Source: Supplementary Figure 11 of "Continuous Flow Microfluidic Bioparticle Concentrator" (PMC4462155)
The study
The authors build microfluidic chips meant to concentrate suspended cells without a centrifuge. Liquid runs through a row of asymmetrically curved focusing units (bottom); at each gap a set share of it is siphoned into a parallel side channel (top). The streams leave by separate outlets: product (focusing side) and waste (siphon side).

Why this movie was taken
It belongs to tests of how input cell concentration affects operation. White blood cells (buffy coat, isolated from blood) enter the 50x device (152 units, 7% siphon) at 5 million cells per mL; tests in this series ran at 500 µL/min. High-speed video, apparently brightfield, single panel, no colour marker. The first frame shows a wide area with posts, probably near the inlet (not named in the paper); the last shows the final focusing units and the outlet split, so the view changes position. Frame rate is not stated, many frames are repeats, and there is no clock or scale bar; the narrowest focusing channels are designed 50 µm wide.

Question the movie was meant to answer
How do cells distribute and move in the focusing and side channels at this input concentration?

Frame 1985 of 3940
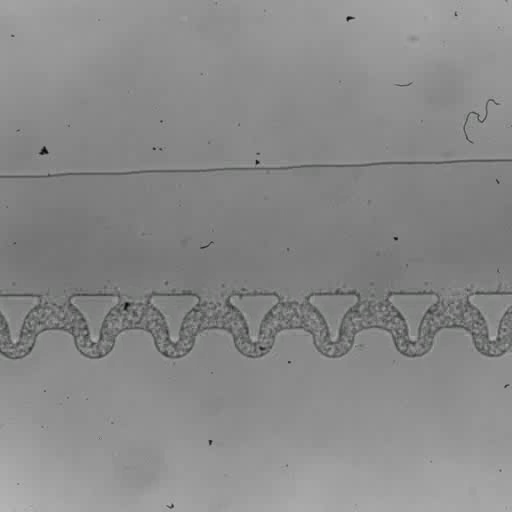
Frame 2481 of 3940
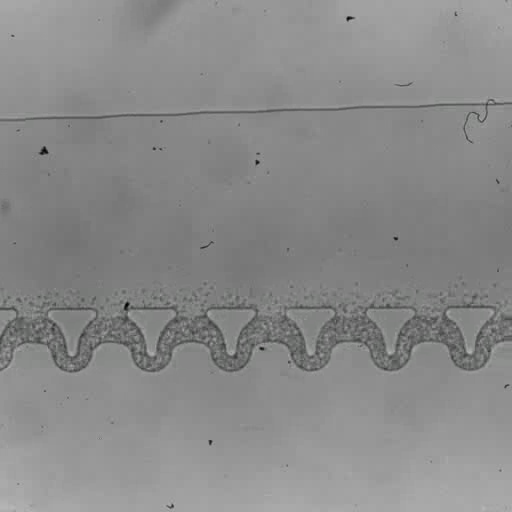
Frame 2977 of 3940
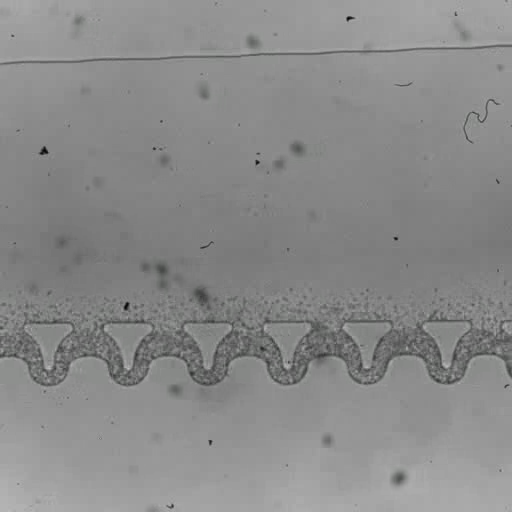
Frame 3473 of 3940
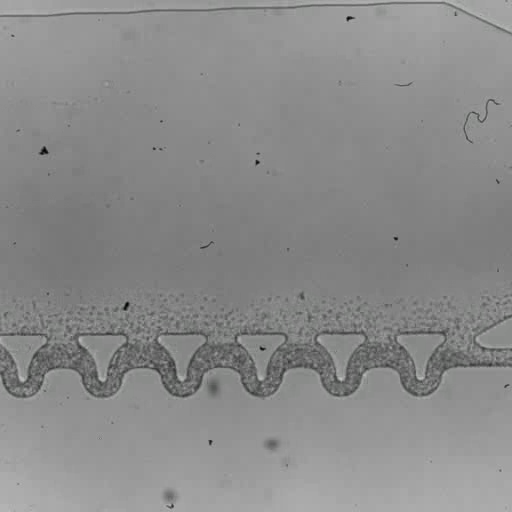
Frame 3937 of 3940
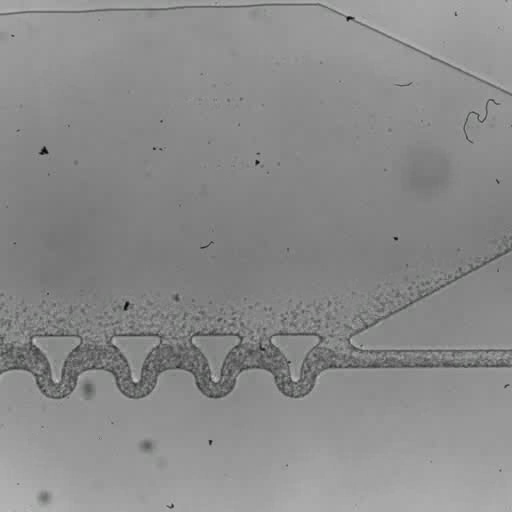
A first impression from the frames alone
The sharp cell-density edge survives crowding and probable strong slowing, so a non-inertial mechanism may help maintain it. Seen: where cells fill the tight turns wall to wall, the wide bends still end in an abrupt edge at each gap, up to the last island. Known: inertial lift falls steeply with speed, and crowding disturbs it; in blood, deformable cells leave a cell-poor wall layer that side branches skim. Inference: late units may keep cells by deformability-driven wall lift, size exclusion at the wall and skimming, rather than inertial focusing. The device would then change mechanism along its length. A simpler alternative is that sparse side-channel liquid dips into the gap, making the edge an interface between two streams rather than a sign of retention.

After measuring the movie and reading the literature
Sharp cell edge is a leaky flow boundary
In one overloaded run of a cell-concentrating chip, the crowded stream keeps a crisp edge at almost every side opening, but cells still leak past it, and a simple flow model suggests the edge is just where two liquid streams meet.

What could not be tested comes first. Flow inside the gaps could not be tracked, and no tracers, stiff cells or slower crowded runs exist here, so the cause of the edge is inferred.

White blood cells at five million per mL overload this concentrator. The first reader saw that packed late units still show an abrupt edge at each opening to the side channel, and proposed that non-inertial forces may keep cells in.

The edge is real in this one run: a density step appears in 1230 of 1251 gap images from frame 1750 on, views of roughly 94 gaps, against 68 of 1251 for a control position. It does not simply survive. Upstream it is diffuse and deep. When the channel packs it becomes about 1 px wide at 7 px depth, then sinks to 10 px and softens to 3 px. In the 10x movie it is gradual.

It is not a seal. Moving cells fill the mouth above it, liquid beside the last islands holds about three times the inlet's cell-like spots, and the escaped band thickens from 6 to 40 px. The authors report this loss and blame crowding.

A flow model without inertia, lift or net exchange puts the boundary between streams 10.7 px below the island tops, 4.9-11.6 px across outlines and drag settings, bracketing the observed 7.2-10.3. Thickening the packed stream two- to fourfold deepens it by 1-4 px, like the observed 3 px. The base model is too deep by 3.5 px early on, and its outline is hand-drawn. Also against a pure dip: in frames 1750-2500 the mouth holds clearly more cells than the liquid just above it, so leakage contributes there.

The paper's stills show the same edge by eye at 100 µL/min, labelled no focusing, and with rigid 4.4 µm beads, both with poor yield. A sharp edge therefore says little about retention, and soft-cell lift is not needed.

Size exclusion with skimming stays open. The paper lowers the siphon share after the 50 µm width; I estimate about 1.3% per unit, a layer near 3 µm, thinner than a leukocyte radius. In this run that protection is incomplete. I could not confirm strong slowing; the authors state it.

Skimming and repeated siphoning are known. What is left as new is the measured sharpening and sinking of the edge. Bead-traced gap flow with and without packed cells would decide. Modest interest.

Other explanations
1. Steric exclusion with skimming of a thin wall layer (about 0.4, can act together with the main account). For: the paper lowers the siphon percentage after 50 µm is reached at 47.76 µL/min; if flow falls to about 10 µL/min over 125 units, about 1.3% per unit is siphoned, a layer near 3 µm in a 2D estimate, below a leukocyte radius. Dark mouths at 100 µL/min. Against: cells leak in the late units here. A wall layer was not resolvable.
2. Deformability-driven wall lift (about 0.05). Not tested in the movie; rigid beads show the edge too, by eye.
3. Residual inertial focusing as main cause in packed units (about 0.15). Fits the diffuse, deeper early zone. Late-unit inertia is not measured, and 4.4 µm beads may still feel some lift.
4. Fresh leakage or a trapped vortex fills the mouth (about 0.15). Leakage fits the higher mouth SD in frames 1750-2500; a vortex is untested.
5. Imaging or compression artefact (below 0.03).

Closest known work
Nearest: PMC4462155 (source, opened): same device; cell loss, viscosity contrast and the edge itself pictured. Left as new: only the measured sharpening and progressive sinking of the edge, in one run.
PMC5577162 (NISA, opened at passages): islands with repeated siphoning, fate set by cell-centre position relative to a streamline; wall lift there is inertial; no packed-stream edge in the passages read.
PMC5038815 (opened at passages): plasma skimming of a cell-free layer at a branch, red cells.
PMC6379272 (opened, one passage returned): inertial chip for fungi; nothing on crowding seen.
PMC11973946, PMC11727769 (abstracts only): side-channel plasma extraction, hydrodynamic filtration.
Nine searches found no paper on this edge.

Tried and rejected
- Tracking in gap mouths and bends gave static residue or weak peaks; the same method finds the side stream.
- Product speed: 49 or 69 px by window; a first attempt was a clipping error.
- Island search range too small; redone in a check.
- 10-90% widths noisy (6.7 px in one block); replaced by bootstrapped 20-80% widths.
- "Mouth equals side stream everywhere" from my first report: withdrawn after; it holds only in some late blocks.
- The slow-crawl argument (0.36 px of new layer per unit against a 7-10 px mouth): weakened, because mouth speed is unmeasured and part of the band growth is channel widening; kept only as inference.
- Upward drift of the side stream: not used, since the outlet splitter could cause it.
- Model control with the side channel removed crashed, so it is not evidence.

